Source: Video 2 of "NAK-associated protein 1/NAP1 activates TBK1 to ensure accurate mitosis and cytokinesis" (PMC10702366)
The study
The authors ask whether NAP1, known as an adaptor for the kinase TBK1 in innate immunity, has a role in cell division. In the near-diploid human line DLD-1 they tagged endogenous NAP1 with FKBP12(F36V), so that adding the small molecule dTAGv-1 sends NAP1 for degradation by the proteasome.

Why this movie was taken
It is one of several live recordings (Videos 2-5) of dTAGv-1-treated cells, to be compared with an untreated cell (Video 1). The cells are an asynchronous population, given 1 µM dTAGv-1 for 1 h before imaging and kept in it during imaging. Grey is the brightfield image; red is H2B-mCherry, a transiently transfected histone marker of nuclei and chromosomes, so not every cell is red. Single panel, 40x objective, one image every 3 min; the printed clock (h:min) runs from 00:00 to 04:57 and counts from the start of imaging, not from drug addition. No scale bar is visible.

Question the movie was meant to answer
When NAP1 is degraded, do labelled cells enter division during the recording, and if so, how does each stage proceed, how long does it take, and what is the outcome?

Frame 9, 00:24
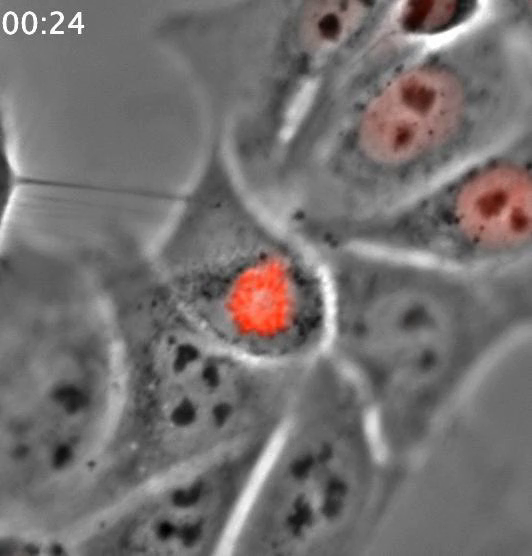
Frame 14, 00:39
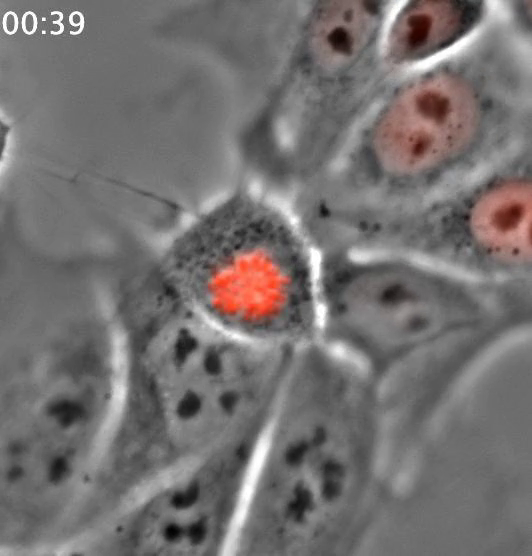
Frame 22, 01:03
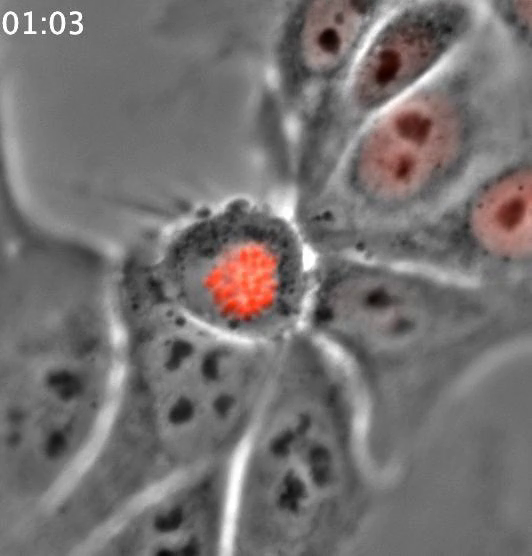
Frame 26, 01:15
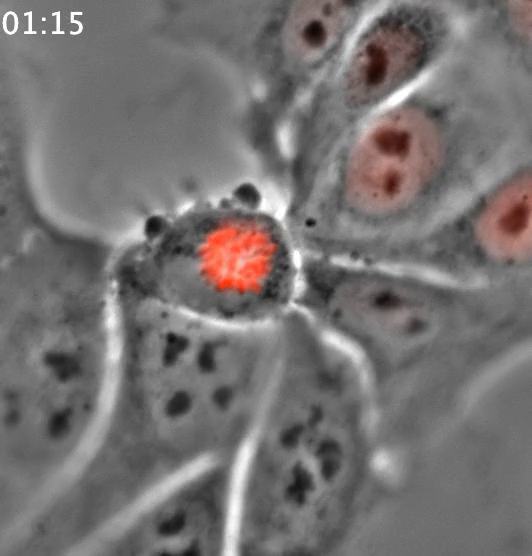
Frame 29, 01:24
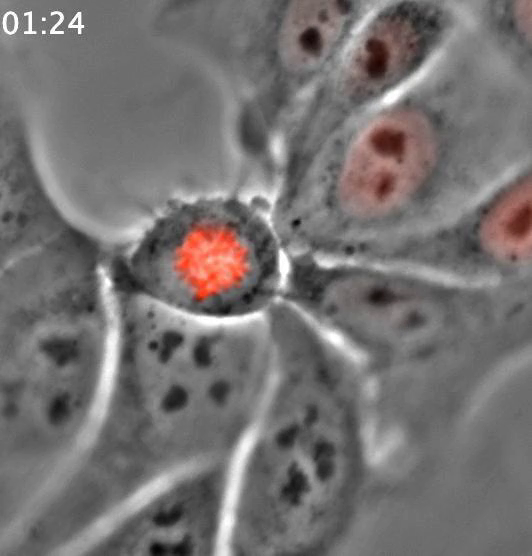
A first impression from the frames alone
The arrest ends early and abruptly for slippage, raising a weakened checkpoint or a satisfied one. Seen: about 3 h 20 min of arrest ends within minutes. Chromosomes are still lobed at 03:33-03:36, smooth by 03:45, and a single expanding nucleus is present by 04:00. Known: slippage under strong spindle poisons usually follows many hours of slow cyclin B loss, and DLD-1 favours slippage over death. Inference: exit this soon may mean that the checkpoint was only weakly signalling, was finally satisfied, or was weakened together with spindle function. The notes say slippage fits best but do not ask why it comes so soon. One cell cannot set a typical time.

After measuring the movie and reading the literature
A stalled cell quits division after 3.4 hours
In one of seven filmed cells treated to destroy the protein NAP1, the chromosomes stayed condensed for about 3.4 hours and then collapsed within about 10 minutes into a single nucleus without dividing; why it left then was not tested.

What could not be tested comes first. These movies carry only H2B and brightfield. Checkpoint signalling, cyclin B loss, spindle shape and NAP1 level in this cell are unseen, and there is no nocodazole comparison. The first reader's mechanism therefore cannot be decided.

The observation is real, in 1 of 7 treated, labelled mitoses across Videos 2-5. In the central cell of Video 2 the nucleus breaks down at 00:09-00:12, and chromatin stays condensed until 03:30-03:36, about 198-207 minutes. Chromosome arms, still resolved at 03:36, are gone by 03:39-03:42. The mass compacts over 9-12 minutes and then re-expands as one nucleus, while the cell contracts into lobes and re-spreads as one cell. The final nucleus holds 0.89-0.97 of the starting H2B signal, or about 0.82-0.84 after correction by a neighbour; true daughters measured the same way hold about half. Saturation makes these values approximate, and final area is only 0.75 of the start. Repeated frames and defocus do not explain the exit.

'Slippage' fits by appearance, and the authors plot that class: about 7% of about 100 treated cells, none visible untreated (Fig. 3W).

'Abrupt' is true but uninformative. The other undivided exit, in Video 3, compacts over a similar time, though less deeply.

'Early' depends on the comparison. DLD-1 cells in drug arrest slip with a T50 of 18.3 h (PMC4868679); I did not see the spread. Among the 7 treated cells here, this is the longest arrest: the Video 3 cell left undivided at about 42 min, Video 4's exited with errors at about 78 min, and 4 others separated their chromatin, one very unequally. Recordings of 4-5 h also miss longer arrests.

Three explanations remain. A checkpoint that held for hours (inference) was not absent, but could have weakened: phospho-Aurora B is about 0.8 after dTAG, yet phospho-Aurora A is unchanged, and a Video 3 cell with stray chromosomes delayed and aligned them before separating. It could have been satisfied late: flattened views at 02:45 and 03:18 suggest a plate seen face-on, though tilt or focus may contribute. Or this is ordinary variability.

The source paper reports neither slippage timing nor checkpoint state; asked by a reviewer, the authors said they did not check. What is new is small: the timing of one slipping cell. Decisive tests: nocodazole arrest length with and without dTAGv-1 over 24 h or more, and cyclin B1 with MAD2 imaged in cells that exit undivided.

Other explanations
1. Checkpoint satisfied late, anaphase failing mechanically. For: flattened views at frames 56 and 67 fit a plate seen mostly face-on; Video 3's first cell forms a rough plate and still leaves undivided. Against: red sum and area also drop in those frames, so tilt or focus may contribute; no separation is seen. Not excluded. 
2. Weakened checkpoint. For: exits with errors at about 42-78 min in Videos 3-4; phospho-Aurora B about 0.8 after dTAG (Fig. 6I); Cdc20 and Cdh1 cited as TBK1 substrates. Against: this cell held for over 3 h; another Video 3 cell with stray chromosomes delayed, aligned them and separated at about 36-39 min; phospho-Aurora A not significantly changed. 
3. Ordinary slippage in the fast tail. For: slippage is a known DLD-1 outcome. Against: I read only a T50, not the spread, so how rare 3.4 h is remains unknown. 
4. Division along the viewing axis, sister out of focus. Against: H2B 0.82-0.97 of start versus 0.47-0.49 for daughters; no second mass; one cell re-spreads. For: final 2D area 0.75 of start. Under 5%. 
5. Death in mitosis: the cell re-spreads to frame 100. Under 3%. 
6. Light damage or H2B overexpression: not excludable for one cell; no untreated slippage in Fig. 3W argues against.

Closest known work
Nearest opened: PMC4868679 (passages): DLD-1 mostly slips under the Eg5 inhibitor AZ138; control T50 to slippage 18.3 h (the passage I read for that panel does not name the drug). Same line and outcome, much later, different cause. 
PMC10702366 (source, opened): scores slippage but gives neither its timing nor checkpoint status. 
PMC7098889 (passages): HeLa in nocodazole; kinetochore MAD2 falls during arrest and slippage needs APC/C-CDC20; no NAP1/TBK1. 
PMC13042919 (passages): AURKA inhibition in Eg5-arrested HeLa gives slippage with aberrant cytokinesis and one large DNA mass; similar look, but phospho-Aurora A is unchanged here. 
PMC4682058 (passages): TBK1 loss gives spindle defects and blocks mitotic progression; my search found no slippage timing. 
PMC12887411 (abstract only, not opened): CWC22 loss gives prolonged prometaphase, then slippage without SAC satisfaction; same kind, other gene. 
Left as new: the arrest length of one slipping cell under dTAG-NAP1, beside a second that left undivided at about 42 min. The mechanism question is open, not a finding.

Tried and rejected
Splice, repeated frames or focus jump at exit: rejected. Intensity dip at frames 73-77 as loss of half the DNA: rejected, it recovers by frame 82. Hidden sister: rejected, with Videos 1 and 5 as positive controls. 'Abrupt' as a mechanistic clue: rejected. 'Early' within this condition: rejected, longest of 7. Aurora A loss as the link: not supported. Limits: my tracker lost the Video 3 cell in frames 1-4 and 6, so its NEBD is by eye; Video 5 stages were viewed only every 4-5 frames and not finely timed.

